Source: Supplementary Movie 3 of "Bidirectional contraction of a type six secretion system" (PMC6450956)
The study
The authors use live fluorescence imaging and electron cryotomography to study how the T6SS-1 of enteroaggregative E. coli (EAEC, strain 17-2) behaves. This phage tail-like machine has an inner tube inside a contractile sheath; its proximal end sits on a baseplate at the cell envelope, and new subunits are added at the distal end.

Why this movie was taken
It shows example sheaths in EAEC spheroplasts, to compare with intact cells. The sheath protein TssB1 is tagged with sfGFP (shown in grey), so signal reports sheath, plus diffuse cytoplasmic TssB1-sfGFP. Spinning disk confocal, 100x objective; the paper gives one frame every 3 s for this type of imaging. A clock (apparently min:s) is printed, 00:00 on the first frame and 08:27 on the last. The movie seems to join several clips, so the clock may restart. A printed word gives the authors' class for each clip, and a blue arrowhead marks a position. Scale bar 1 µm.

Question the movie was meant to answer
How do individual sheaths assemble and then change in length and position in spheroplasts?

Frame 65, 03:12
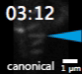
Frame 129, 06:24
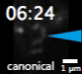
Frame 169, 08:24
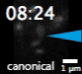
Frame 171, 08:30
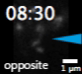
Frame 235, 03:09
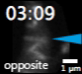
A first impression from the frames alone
Long-waiting sheaths fire in a late cluster instead of at an even rate. In the frames, three sheaths are extended from 00:00 and the marked one from about 02:20, and none contracts before 05:12. All four then contract at 05:15, 05:57, 06:45 and 08:15. From these times, roughly 1,100 sheath-seconds of waiting give no event, and about 310 sheath-seconds after the first firing give three more. The second spheroplast has a similar shape: no contraction for 3.5 min, then several from 03:33 on. My notes read the unequal times as independent firing, but events can be unsynchronised and still share a rising hazard. Inference: accumulated light damage, envelope stress in the wall-less cell, or one firing disturbing its neighbours could raise the rate. Clip selection and small numbers are the main alternatives.

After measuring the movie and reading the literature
Four loaded sheaths fire late in one cell
In one wall-less bacterium, four of four followed contractile 'spring guns' stayed loaded until about five minutes into the clip and then fired one by one over the next three minutes, but one cell is too little to tell a shared cause from chance, ageing of each gun or choice of clip.

What cannot be settled comes first: the cause. Dwell times in many unselected spheroplasts, a light-dose series and a neighbour test are needed, and none can be run here. The only spheroplast movie has two clips with several sheaths, and one of the two shows the pattern.

The timing itself is real. In the first spheroplast three sheaths are loaded from the first frame and a fourth grows to full length by about 02:12. None of the four contracts before 05:12. The marked sheath then shortens at frame 105, the top at 119-120, the bottom at 135-136 and, less cleanly, the oblique one at 164-166. Repeated frames, drift, focus or a sudden leak do not account for the three clear events. Waiting is about 1,100-1,190 sheath-seconds with no event, then 313 with three.

A constant independent rate gives P about 0.01, for four events and a window chosen after looking. The second spheroplast gives 0.2-0.4, and one of its two original sheaths still looks extended at the end.

A rising rate need not be shared. The source reports 236 +/- 106 s extended in intact cells, too narrow a spread for a memoryless process. I infer that hazard grows with a sheath's own age; a gamma law with these values gives one firing per 80-94 s beyond five minutes, so the burst would be ordinary. The same law fails on the silence, P about 0.0005, and does worse there than an exponential of equal mean (0.019). It recovers only if mean dwell here was 450-550 s, which nobody measured. Taking silence and burst together, the best age law beats the best exponential about twofold, which is almost no evidence. The youngest of four also fired first, against a simple age order.

For a cell-wide cause there is that same fact and a twofold fall in diffuse signal; against it, no step at the firings and the unfired sheath in clip 2. In V. cholerae, photobleaching was judged not to affect sheath dynamics. Neighbour triggering is weak: the sheath touched by the first contracted body fired last. My Movie 1 detector failed its controls; its falling counts, null pair tests and loose-threshold pair excess are reported but not used.

The source shows this cell but plots only the marked sheath. The nearest later paper opened discusses firing of several long-resident sheaths on a cue. What is left as new is one cell's joint timing: worth a dwell-time survey, not a conclusion.

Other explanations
1) Constant hazard per sheath plus chance and clip selection, about 25%. For: four events, post hoc window, only about twofold worse than the best age law, clip 2 compatible. Against: P about 0.01, published CV. 
2) Cell-wide rising hazard (light dose, envelope stress, cell state), about 15%. For: youngest fired with the oldest; diffuse signal falls twofold. Against: no step in leak, focus or position; in clip 2 one of two original sheaths still looks extended after nearly 8 min. In V. cholerae few sheaths contracted after deliberate photobleaching and the authors infer no effect on sheath dynamics (PMC5511345); other species. 
3) One firing disturbs neighbours, about 10%. For: contracted marked sheath touches and moves with the oblique one; loose-threshold pair excess in Movie 1 (426 against 385 +/- 18.5 within 15 s), from a detector that failed controls. Against: that touched sheath fired last, about 180 s later; gaps are 42, 48 and 90 s; strict threshold 130 against 124.6 +/- 10.1. 
4) Image artefact: not supported for the three clear events; the fourth may be partly overlap. 
Remaining about 10%: other or mixed.

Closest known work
Nearest: PMC6450956 (source, opened). Same strain and cell; gives mean and SD of extended time in intact cells; not the joint timing of sheaths within a spheroplast. 
PMC7896307 (opened, passages): long-TssA systems stay extended, H2 beyond 10 min, and discusses firing of multiple apparatuses per cell on a cue; in the passages read it does not measure clustering. 
PMC6745524 (opened, passages): V. cholerae anchored time average 50 s, up to 220 s, n = 150; other species. 
PMC5511345 (opened, passages): V. cholerae spheroplasts, contraction within 2 ms, photobleaching; no clustering in passages read. 
PMC7545191 (opened, passages): trigger of contraction remains elusive. 
PMC10618060 (not opened, opening seen): model of firing kinetics and position. 
Left as new: only the joint timing of four sheaths in one cell.

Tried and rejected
Automated contraction detectors and space-time pair tests on Movie 1 are not used as evidence: clip 1 controls failed and time-reversed counts were similar. For the record, counts fell over time (for example 121, 91, 106, 92, 81; reversed 115, 86, 89, 76, 63). Pair tests in a check were null or slightly below expectation (107 against 128.2 +/- 10.3). In a check loose thresholds gave excess pairs within 15 s (1641 against 1447.5 +/- 37.6; 744 against 670.9 +/- 23.7; 426 against 385.4 +/- 18.5), the strict one did not (130 against 124.6 +/- 10.1). A field-wide step at frame 120 from one loose detector was at most about 1 px of motion. Sudden leak not found. Clip 2 as a replicate rejected. My earlier claim that age alone can largely explain the pattern was narrowed, because the published age law fits the silent period worse than an exponential.

